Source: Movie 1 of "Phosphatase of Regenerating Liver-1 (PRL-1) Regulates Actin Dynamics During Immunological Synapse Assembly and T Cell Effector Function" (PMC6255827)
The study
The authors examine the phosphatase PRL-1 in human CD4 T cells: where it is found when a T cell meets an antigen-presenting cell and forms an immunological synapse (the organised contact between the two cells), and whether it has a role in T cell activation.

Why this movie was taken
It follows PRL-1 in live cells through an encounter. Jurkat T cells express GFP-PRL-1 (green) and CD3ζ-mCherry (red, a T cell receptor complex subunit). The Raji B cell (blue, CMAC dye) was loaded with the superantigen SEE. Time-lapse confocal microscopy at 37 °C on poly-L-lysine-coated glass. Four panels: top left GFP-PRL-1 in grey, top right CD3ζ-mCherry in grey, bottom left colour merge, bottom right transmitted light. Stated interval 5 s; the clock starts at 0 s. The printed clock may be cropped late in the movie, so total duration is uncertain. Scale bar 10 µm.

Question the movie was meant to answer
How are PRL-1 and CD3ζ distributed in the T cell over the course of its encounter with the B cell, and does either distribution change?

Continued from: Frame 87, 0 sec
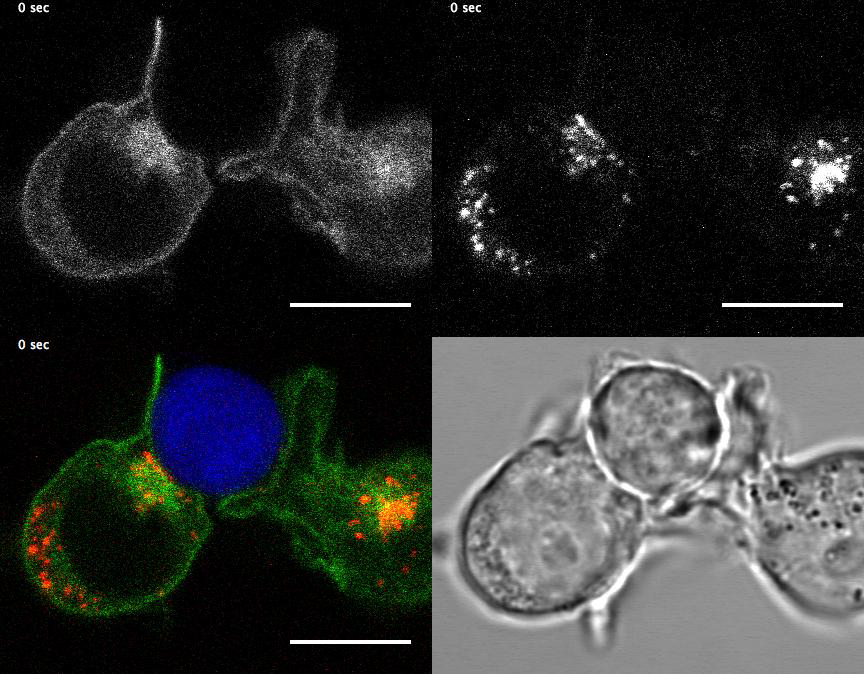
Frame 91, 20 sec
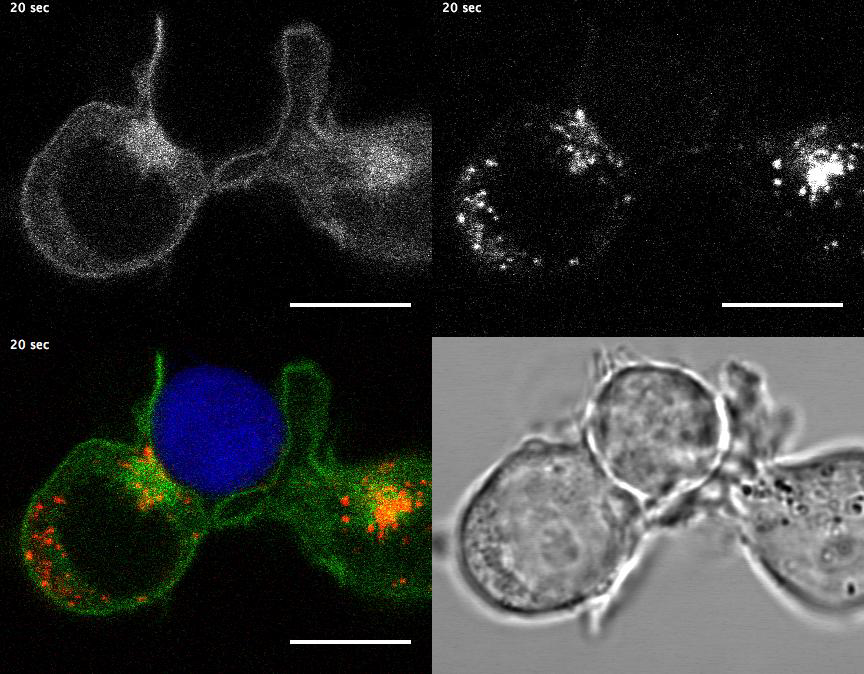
The second T cell is fitting its front more closely to the B cell while the first T cell holds its docked synapse. The second cell's finger extends by less than 1 µm beneath the B cell, nearly closing the gap to the first T cell by 15–20 s. Its membrane now follows the B cell's underside and flank as a smoother line, and the ruffles on its lower front flatten. Actin-driven spreading and adhesion are probably turning folded membrane into close contact.

Its mixed PRL-1–CD3ζ pool does not advance: the puncta shuffle around a bright core still several micrometres back, so membrane spreading continues without visible polarisation. A faint CD3ζ trace along the finger could be surface receptor or GFP bleed-through.

In the first T cell, the PRL-1 pool stays against the contact, consistent with stable docking. CD3ζ puncta there and in the far-side crescent rearrange and look somewhat sparser, without net transfer toward the synapse; vesicle movement through focus or bleaching could explain this.

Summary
The T cell probes a superantigen-loaded B cell with membrane protrusions, contacts it and then reorients its interior toward it. From 0 to 40 s it ruffles beside the B cell; by 80–90 s membrane bridges the gap. An internal PRL-1 pool, probably endosomal, lies about 14 µm from the B cell at 0 s, creeps inward from about 40 s and comes to about 9 µm at 140 s, then moves fastest, at 5–6 µm/min, to stand about 4 µm away at 225 s, with many CD3ζ puncta. As it passes, the dark nuclear region gives way beside the contact and reappears behind the pool (100–175 s). Dynein pulling the centrosome and recycling endosomes is a likely mechanism, known from other synapses but not tested here.

The contact broadens by 225 s, and both pools gather behind it by 285 s. From about 255 s the B cell extends a stained process beside the T cell's blade. From 345 to 425 s, loose sheets retract and the PRL-1 pool fades somewhat, partly through bleaching and probably focus drift. A second T cell appears to engage the B cell from about 375 s. After the clock restarts, following an unknown gap and probably in a new plane, the first cell's pool is compact against the contact, while the second cell spreads without its pool visibly advancing.

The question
Both distributions change. PRL-1 is on the plasma membrane and in protrusions throughout, and in an internal pool that is far from the B cell at 0 s, crosses the cell (40–225 s) and remains near the contact (285 s, restarted 0–20 s). Later work places PRL-1 traffic to the synapse in CD71-containing recycling endosomes (PMC7177812), which fits this pool. Contact membrane is no brighter than free membrane from 125 to 300 s. The early blade reaches about twice that level (60–70 s), which stacked membrane or real recruitment could explain. CD3ζ begins as scattered puncta; the contact-side third of the cell goes from about a quarter of its spot signal (125 s) to more than half (225 s), then falls to about 30% (425 s) as the far side brightens.

The movie answers partly. Internal redistribution is clear, but surface accumulation is unresolved where the pool lies against the membrane. One focal plane, bleaching and the time gap limit the reading, and PRL-1's function is not tested.

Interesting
CD3ζ does not stay polarised with PRL-1: its balance shifts back to the far side after 325 s while the PRL-1 pool stays near the contact. The far-side puncta may be a separate vesicle population or surface clusters, or a drifting plane may reveal them. I am confident of the split, less of a true reversal; surface CD3 labelling, Rab markers and volumetric imaging could test this.

A PRL-1-bright protrusion persists at the far pole to 425 s, then falls at the field edge. Its CD3ζ signal relative to PRL-1 is about twice that of the other membrane, although its GFP is partly saturated. It could be a uropod-like domain or simply folded membrane. Persistence is clear, enrichment uncertain; a neutral membrane marker, ezrin staining and a GFP-only bleed-through control would help.

The second T cell wraps the B cell while its PRL-1–CD3ζ pool stays about 7 µm back, so spreading may not suffice for docking. It may simply be at an earlier stage, and its contact history is incomplete. Confidence is low; longer imaging with centrosome and calcium reporters, with and without SEE, could separate delay from weak signalling.

